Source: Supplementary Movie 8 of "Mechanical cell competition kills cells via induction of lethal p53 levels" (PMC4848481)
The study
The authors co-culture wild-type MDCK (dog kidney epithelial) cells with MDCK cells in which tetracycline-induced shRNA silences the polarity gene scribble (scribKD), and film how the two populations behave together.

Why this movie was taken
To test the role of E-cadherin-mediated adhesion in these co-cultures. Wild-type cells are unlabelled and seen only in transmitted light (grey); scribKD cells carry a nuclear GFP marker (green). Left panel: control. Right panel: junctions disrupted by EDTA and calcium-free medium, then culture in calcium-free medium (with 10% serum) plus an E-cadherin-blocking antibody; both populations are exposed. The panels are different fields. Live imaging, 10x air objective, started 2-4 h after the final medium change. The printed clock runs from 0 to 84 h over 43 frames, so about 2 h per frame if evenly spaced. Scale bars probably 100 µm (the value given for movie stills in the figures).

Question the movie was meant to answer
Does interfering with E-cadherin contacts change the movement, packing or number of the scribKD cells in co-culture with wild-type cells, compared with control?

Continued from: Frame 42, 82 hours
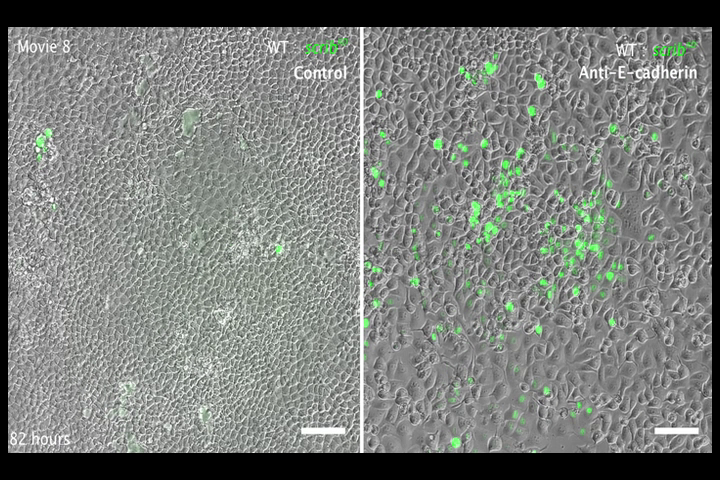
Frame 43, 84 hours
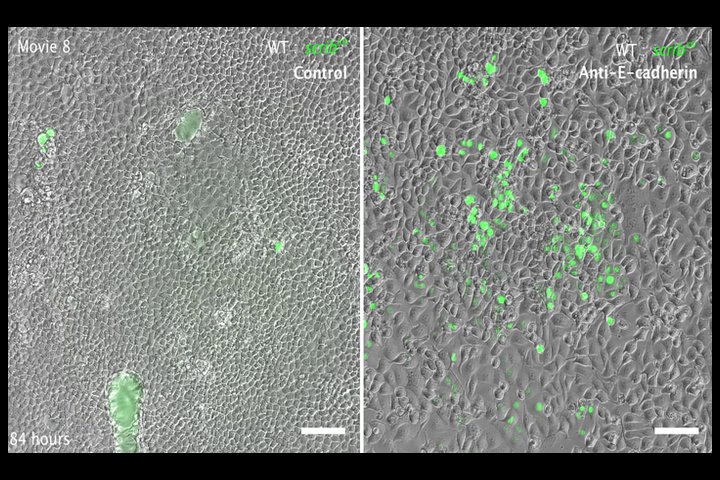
The wild-type control sheet now behaves strongly like a sealed, transporting epithelium. Two of the blisters present at 82 hours enlarge within the packed monolayer: the upper one about doubles in area to 3,000 µm², and the lower one swells about tenfold to over 11,000 µm² and runs out of view. They are probably domes, lifted by fluid pumped beneath tight junctions, and they are far larger than those that rose and flattened from 72 hours onward. With the last pockets closed, less fluid may be escaping. Their diffuse GFP-channel glow is unlike nuclear GFP and is probably background, not returning scribKD cells. One core nucleus and the small field-edge knot are all that clearly remain, among debris.

Under E-cadherin block, no domes appear, as expected if junctional sealing is weakened. One scribKD group draws into a thinner file and the other narrows and lengthens. A bright round nucleus becomes speckled, suggesting another death, but many intact nuclei persist. Over the movie, E-cadherin block thus reduced sustained compaction and elimination, although treatment stress and different starting layouts limit attribution to E-cadherin alone.

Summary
MDCK cells use E-cadherin to couple neighbours into sheets that carry tension and move together. In the control, separate scribKD and wild-type islands proliferated and fused from about 6-8 h. The scribKD patch at first grew with its cells; by 34 h some were packed against wild-type neighbours while others spread toward open substrate. Wild-type cells then closed in at 38-44 h, and the scribKD core shrank, narrowed and pinched in two. A second colony moved away at about 20 µm per hour once wild-type cells joined it at 40-42 h. Convincing nuclear fragmentation and loss began at 46-48 h, after compaction. By 60-62 h the core was a few nuclei among debris, while wild-type cells kept filling space without visible breaks. Probable domes rose and flattened from 72 h, the monolayer was sealed by 80 h, and larger domes swelled by 84 h.

Under E-cadherin block, cells still divided, touched and clustered, but scribKD cells exchanged neighbours, crawled outward and intermingled with unlabelled cells. Tight groups formed and loosened repeatedly (50-52, 66-70, 74-78 h). Some labelled and unlabelled cells probably died, yet many scribKD nuclei remained at 84 h.

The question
Partly. Interfering with E-cadherin contacts changed all three features. Movement shifted from displacement of cohesive groups to dispersal and mixing; packing became local and reversible; and many more scribKD cells survived. The 34 and 48 h frames show the packing difference best, and 62 and 84 h the difference in number: detectable nuclei fell from about 110 to fewer than 10 in the control. Protection was incomplete: under block they rose from about 55 to 240, then fell by about a third after 50-60 h, through death, movement or dimming. One field per condition, more scribKD cells at the start under block, calcium removal affecting all cadherins, and treatment of both populations prevent assigning the effect to E-cadherin alone, or to either cell type. Another movie of this study is reported to show that lowering scribKD E-cadherin to wild-type levels prevents contact mediated migration, which points to the scribKD side.

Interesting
First, isolated scribKD cells in the control died at very different times, one persisting until about 74-76 h despite wild-type surroundings. Contact alone may not suffice, which fits the idea that these losers are killed by crowding rather than by touching winners (PMC8137148); cell-cycle state or knockdown level may also set the delay. The delay is clear, its cause unknown. Single-cell tracking with p53, caspase and scribble reporters could test this.

Second, scribKD cells repeatedly moved toward free edges, alone along the seam at 34-40 h and as a whole colony at 40-48 h. They may be squeezed outward, or may migrate actively, even guiding wild-type cells. The colony's speed-up on contact is clear; who drives it is not. Traction-force microscopy, and confinement that removes the free edge, could separate these.

Third, blister-like areas appeared only in the control, cycling from 72 h and largest at 84 h, suggesting that the sheet became sealed and transporting despite the losses. I am fairly confident they are domes. Confocal height imaging, ouabain treatment and tracer permeability could confirm it and test whether barrier function is lost under block.

